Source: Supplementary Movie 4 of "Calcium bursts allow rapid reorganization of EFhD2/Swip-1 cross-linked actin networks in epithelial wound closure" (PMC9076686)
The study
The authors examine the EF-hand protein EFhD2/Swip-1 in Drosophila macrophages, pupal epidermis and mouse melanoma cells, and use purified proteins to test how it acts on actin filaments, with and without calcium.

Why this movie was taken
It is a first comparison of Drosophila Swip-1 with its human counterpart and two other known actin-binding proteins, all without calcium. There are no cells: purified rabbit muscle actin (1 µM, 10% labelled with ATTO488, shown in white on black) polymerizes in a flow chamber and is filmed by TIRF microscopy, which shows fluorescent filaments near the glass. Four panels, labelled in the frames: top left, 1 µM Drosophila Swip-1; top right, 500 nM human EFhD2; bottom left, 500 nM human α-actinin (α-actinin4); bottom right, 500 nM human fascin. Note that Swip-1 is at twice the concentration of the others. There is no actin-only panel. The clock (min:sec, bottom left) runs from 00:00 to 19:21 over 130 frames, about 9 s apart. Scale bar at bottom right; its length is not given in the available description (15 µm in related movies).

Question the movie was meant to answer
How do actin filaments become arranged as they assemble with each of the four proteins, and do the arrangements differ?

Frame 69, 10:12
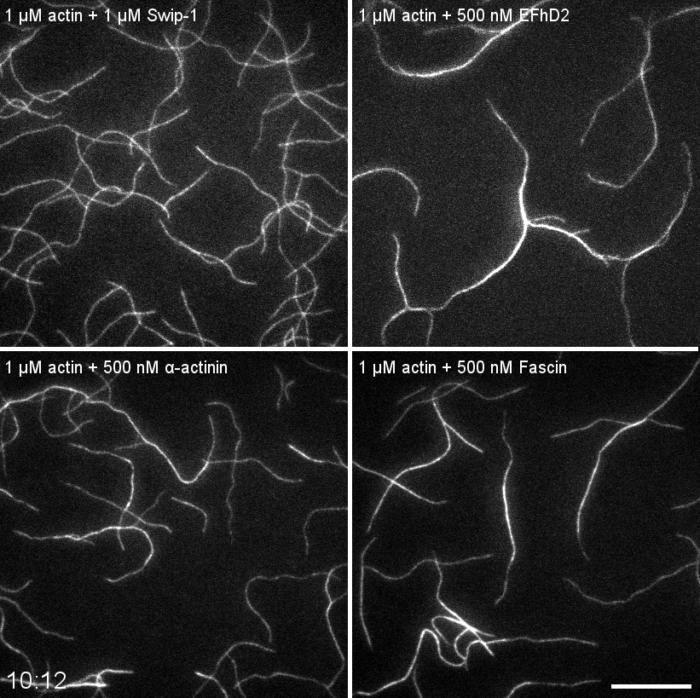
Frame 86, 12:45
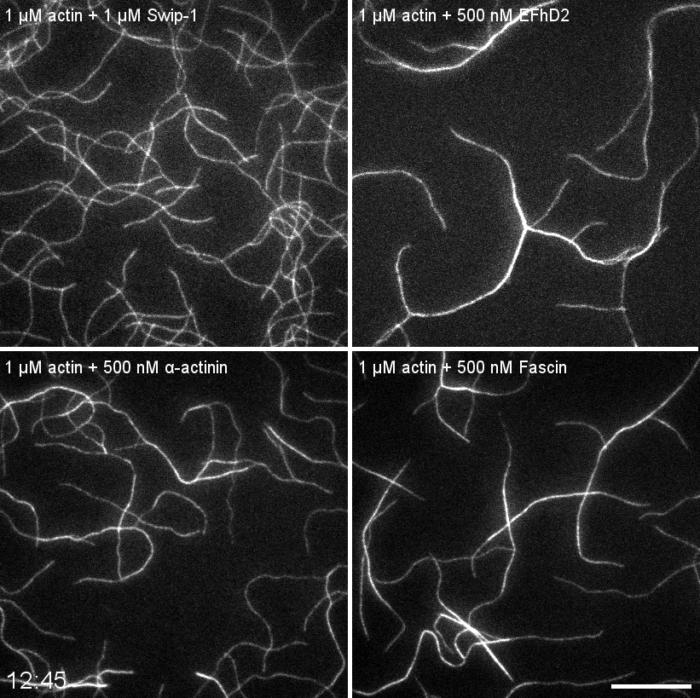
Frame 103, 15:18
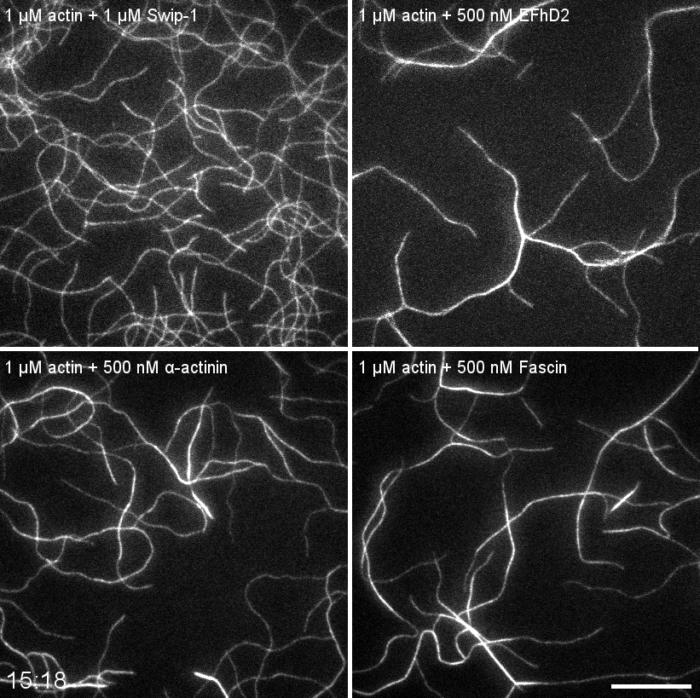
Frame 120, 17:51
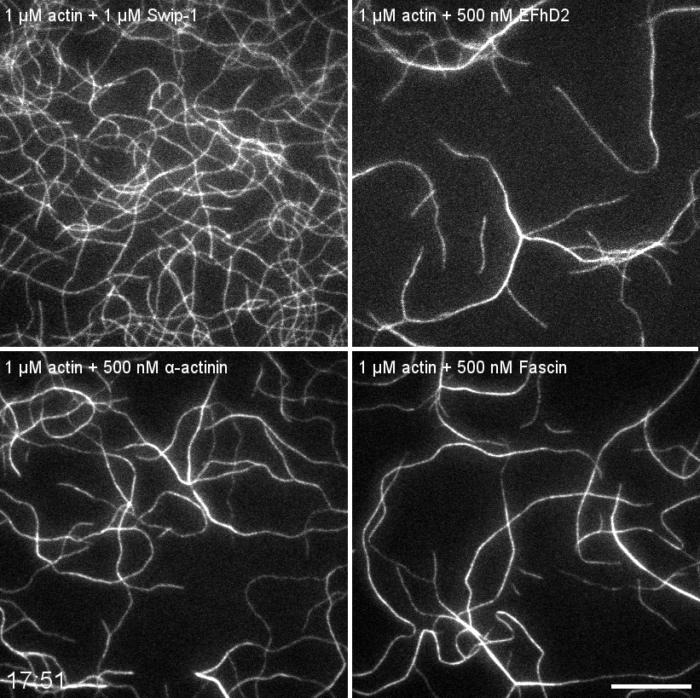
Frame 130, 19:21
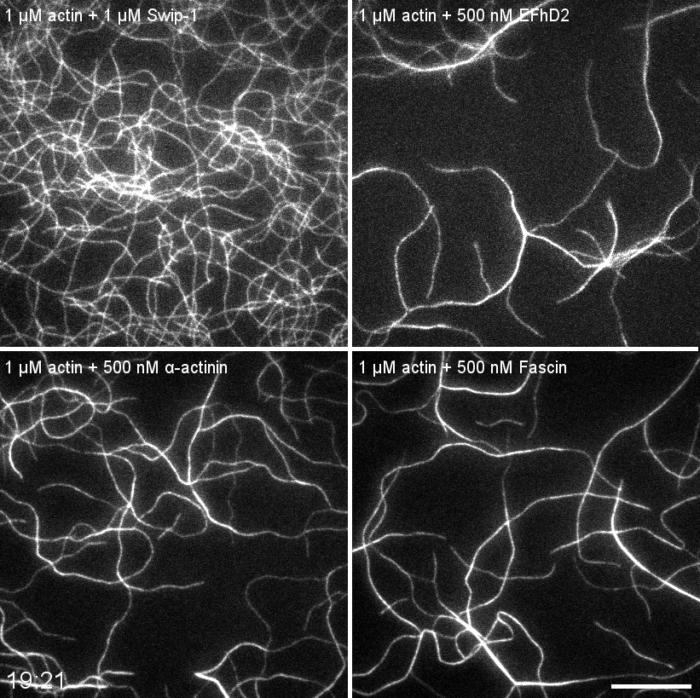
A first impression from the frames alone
Late, abrupt densification of the Swip-1 mesh. Seen: after many minutes of gradual filling, the upper-right patch brightens between 17:33 and 17:51 and the left-centre patch strongly between 18:09 and 18:45. Other regions change less. Inference: the mesh may reach a density at which local gathering becomes cooperative, or a deeper mesh may be drawn toward or settle onto the glass. Steady growth alone fits the sudden local rise poorly.

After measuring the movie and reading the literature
Filaments seem to drop onto the actin mesh
Near the end of the film two patches of the actin mesh brighten in sudden steps, most likely because already-grown filaments floating above enter the thin imaged layer, and not because the mesh on the glass pulls itself together.

Height above the glass was not recorded, so the descent proposed here is inferred. What is seen is this. In 2 of 2 patches named by the first reader, the Swip-1 mesh brightens abruptly and then levels off: upper right from 97 to 141 grey levels over frames 119-121, left centre from 105 to 159 over frames 122-126, while the rest of the field climbs smoothly. The patches hold about 41% of the late gain in 14% of the area; the whole panel also accelerates.

Frame by frame, most old strands stay and new bright strands appear among them. On their pixels brightness jumps within one 9 s frame and mostly persists. At upper right the longest single new piece is 30 px, against 1.6-1.8 px of growth per frame for two isolated filaments. Left-centre pieces are shorter, so growth is less firmly excluded there. All 43 large tile steps in this panel, 22 of them late, add light without matching loss nearby; the same test fails about half of the steps in EFhD2 and Movie 5 panels, where filaments swing sideways. Neighbouring mesh does not move inward, and an imposed 1% contraction would have been detected.

The best reading is that filaments grown in solution enter the thin lit layer and lie on the mesh. This supports the first reader's second suggestion and not the first: late gain is unrelated to prior local density, and tiles of equal brightness step more often late than early, with one sparse exception. A change in the whole sample cannot be excluded.

Several results limit this. No haze builds up before the strands appear, so a slow settling is not seen. The left-centre surround moves slightly outward, beyond its quiet range, with only 58 of 94 blocks matched. General growth could mask small losses. Whether the pieces were linked before arrival is untested.

Nor is it particular to Swip-1: steps over 90 px-eq without nearby loss occur in alpha-actinin (4 of 4), fascin (4 of 4) and actin alone (2 of 2), as well as Swip-1 in Movie 5 (2 of 2) (by eye). The dense late form has no replicate.

The paper's text, Fig. 3, Supplementary Fig. S3, movie descriptions and review passages do not mention it. Landing from solution followed by cross-linking is already described for anillin. What is left is an ordinary event in this assay, and a caution that brightness in such films does not measure growth at the surface alone.

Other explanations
Lateral contraction or gathering (about 5%): for, bright convergence; against, no inward motion in 2 of 2 patches, no ring loss in 22 of 22 late steps. Below 1% it is untested.
Local density threshold or cooperativity (about 6%): for, late onset; against, steps also occur at low density (for example frames 47, 55), prior density does not predict late gain (Spearman -0.06, p 0.36), and tiles of equal brightness (60-130) step at 0.014-0.0165 per tile-frame late but mostly 0-0.0035 earlier. One sparse earlier bin went the other way (0.0143, brightness 100-130, frames 75-100, 70 tile-frames). A whole-sample threshold is not excluded.
Steady surface growth alone (about 4%): too slow for UR; part of the smooth field-wide rise is surely growth.
Focus, chamber or illumination change (about 4%): steps are local and at different times; slow local change not fully excluded.
Side-by-side bundling (about 1%): intensity is added rather than redistributed.

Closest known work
PMC8319318 (opened at passages), nearest: TIRF with the passive crosslinker anillin; states that filaments landed from solution and cross-linked lengthwise to immobilised filaments, also with 0.1% methylcellulose. Same: landing plus cross-linking. Differs: anillin, bundling and sliding contraction; here Swip-1, a mesh, no contraction.
PMC9479110 (opened at passages): fascin bundling in TIRF, delay set by diffusional encounters; parallel bundles, not a mesh.
PMC2443286 (opened at passages): methylcellulose at 0.2% and above bundles 9.5 µM actin; this assay has 0.25%; bulk, no crosslinker.
PMC10070769 (opened at passages): review of Swip-1 cross-links; no such event in the passages read.
PMC9076686 (source, opened): networks, not landings.
Left as new: only that such arrivals account for the late bright patches in this Swip-1 film.

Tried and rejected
Drift, repeated frames, illumination jump. Contraction of 1% or more. Local density threshold. Swip-1 specificity: ring-loss-free steps over 90 px-eq also occur with alpha-actinin (4 of 4), fascin (4 of 4) and actin alone (2 of 2); the EFhD2 panel has none that large. Corrected from my first draft: the 43 px of new skeleton at UR is several pieces, longest 30 px; and "all three other movies repeat it" was too wide.

